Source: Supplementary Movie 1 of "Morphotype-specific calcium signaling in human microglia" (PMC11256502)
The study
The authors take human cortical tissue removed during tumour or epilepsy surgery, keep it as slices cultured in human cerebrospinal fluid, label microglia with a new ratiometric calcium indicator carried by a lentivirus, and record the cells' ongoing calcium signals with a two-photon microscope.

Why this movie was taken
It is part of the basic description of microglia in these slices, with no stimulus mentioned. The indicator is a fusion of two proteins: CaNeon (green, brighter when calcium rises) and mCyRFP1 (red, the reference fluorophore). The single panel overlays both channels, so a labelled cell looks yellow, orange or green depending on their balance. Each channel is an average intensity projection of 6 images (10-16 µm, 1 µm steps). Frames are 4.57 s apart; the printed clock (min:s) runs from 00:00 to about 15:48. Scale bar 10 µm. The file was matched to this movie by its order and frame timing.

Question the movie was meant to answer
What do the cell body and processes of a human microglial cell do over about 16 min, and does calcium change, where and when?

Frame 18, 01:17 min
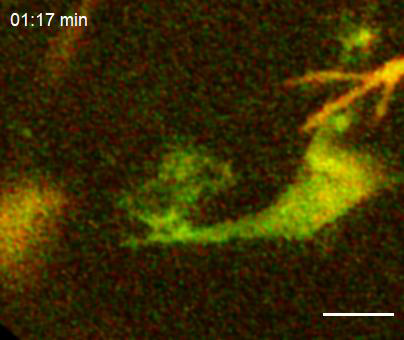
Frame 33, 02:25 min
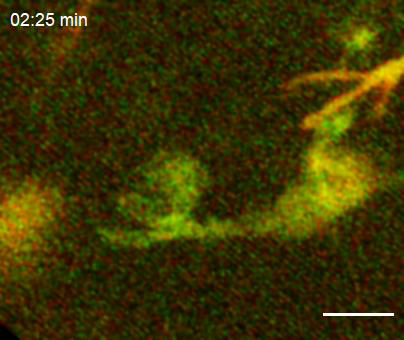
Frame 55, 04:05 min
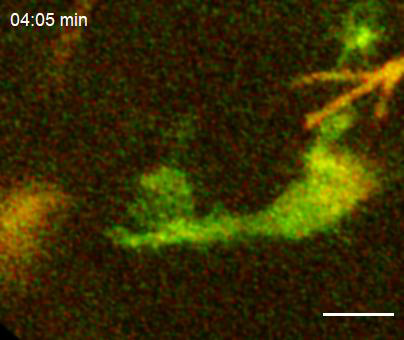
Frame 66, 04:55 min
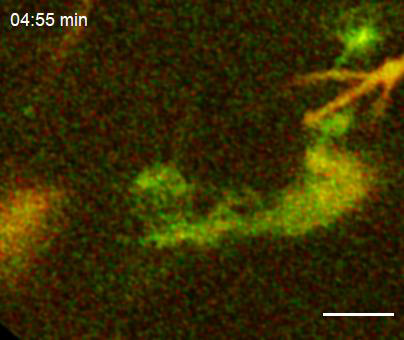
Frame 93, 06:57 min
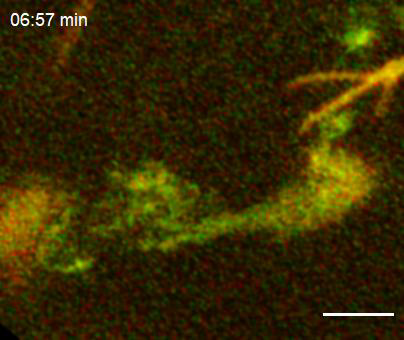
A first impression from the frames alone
A separate patch rises with all five events, but its timing drifts from leading to lagging and it finally stays high. Seen: the patch brightens within about 20 s of the central soma in every rise. It leads in the second to fourth, lags in the fifth (from about 13:41), grows short spikes by 14:18, and is still CaNeon-rich at 15:48 while the central cell rests. A thin thread links it to the neighbour's upper process, yet that process does not pulse. Inference: shifting phase argues against a passive continuation of the central cell and fits either a second oscillating compartment or cell weakly coupled by a shared diffusible cue, or chance alignment of two similar periods. If it belongs to the central cell, it is an outlying branch with its own calcium control; if to the neighbour, it is a branch tip isolated from its parent.

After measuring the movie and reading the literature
Outlying microglial patch pulses with the cell, off-beat
In one recording, a small labelled patch about 25 micrometres from a human microglial cell body brightens with all five of that cell's calcium pulses, about 10-16 s early in three and 8-11 s late in two; it is probably an outlying branch of the same cell, but the connection was not seen.

A small labelled patch lies about 25 µm from the body of one human microglial cell, beyond a quiet neighbour's slender processes. It brightens with 5 of 5 calcium events of the central cell, while red hardly changes and the neighbour answers none. This rests on one patch in one movie.

Timing does not drift from leading to lagging, as first described. The patch is late by about 8 s in event 1, early by 12, 10 and 16 s in events 2 to 4, and late by 11 s in event 5. The signs hold for three thresholds, though three of fifteen ranges touch zero. In event 2 the far arbor starts about as early, so the patch is clearly first in the whole cell only in events 3 and 4. The final high state is a slow decay, half the rise remaining and falling; fading red exaggerates its green colour.

Ownership is not settled, and no available test can settle it. The neighbour is a poor parent: lower ratio, no shared events, and its own rise at about 915 s while the patch falls. The central cell fits better. A pulsing stub leaves its soma and disappears under the lower process; a pulsing thread leaves the patch and disappears at the upper process. The gap between them shows a weak event signal, just above background nulls, positive in 4 of 5 events, and dependent on box choice.

One result went against a simple wave along one branch. The thread follows the patch's waveform and the stub follows the soma's, so the change happens at the unseen crossing. That fits a narrow link between two excitable compartments, and also two cells. I lowered the same-cell reading to about 68% and raised the two-cell reading to about 24%. Shifting order argues only against passive spread, not against one cell with more than one start site. Chance alignment is unlikely (about 0.006-0.007), with only five events.

Supplementary Movie 2 shows three distant cups rising together while the soma stays flat, a related behaviour, but cannot test the switch.

The source paper reports compartmentalised and oscillating calcium and cites this movie for motility; the patch and onset order appear in none of the text or figures I opened. Mouse microglia are already known to send signals toward or away from the soma. What is left is one human example of repeated switching order. Shared timing is seen; the link, start site and cause are untested.

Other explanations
1. Second microglial cell, or a piece of one mostly outside the six-plane stack, loosely synchronised with the central cell: about 24%. For: waveform changes at the crossing, no resolved bridge, switching lead/lag, single-humped patch events when the soma shows two peaks in events 1-2, slow last decay. Against: facing pulsing stub and thread, weak gap signal; the touching labelled neighbour answers 0 of 5 events, so a shared cue would have to be selective.
2. Chance alignment of two independent rhythms: about 4%. Onset nulls 0.006-0.007, but five events only and similar periods; circular-shift correlation gave only 0.046-0.067.
3. Branch tip of the neighbour: about 3%. For: the thread meets its upper process. Against: low G/R, 0 of 5 events, own rise at about 915 s while the patch falls.
4. Focus, drift, gain or scattered-light artefact: about 1%. Red barely changes, neighbour and left cell do not pulse, onsets differ from the soma's.

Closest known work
Nearest: PMC12772526 (opened): mouse microglia in vivo; process events stay local or travel toward or away from the soma, both within one cell, and pause at branch points. Left as new here: one human cell, one outlying patch, with 5 of 5 repeated events shared with a soma and the order switching (3 early, 2 late); that study excluded soma-invading events from direction analysis.
PMC11256502 (source, opened): compartmentalised, sometimes oscillating calcium in human microglia; no onset order.
PMC7402678 (opened): mouse microdomain signals; soma and processes synchronise in spreading waves after status epilepticus. Differs: provoked, mouse.
PMC5553643 (opened): nucleotide-mediated waves between BV-2 cells after mechanical stimulation, about 10 µm/s. Relevant to rival 1; differs: cell line, evoked.
PMC3655668 (not opened, seen): gap junctions in cultured microglia; a lead only.

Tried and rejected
Circular-shift correlation: borderline (0.046-0.067), because shifts by one period realign two periodic signals; replaced by onset nulls. Along-path kymograph: could not resolve a front through the crossing. Graded wave along one process: not supported, thread follows patch and stub follows soma. First gap test with 15x11 boxes: the mean gap rise of 3.2 was not distinguishable from that null (sd 3.3, maximum 22.7), some of whose boxes appeared to touch the moving arbor; repeated with smaller boxes in empty background, so this positive depends on box choice. Patch driving the neighbour's late rise: one event, no clear start at the thread contact; left open.

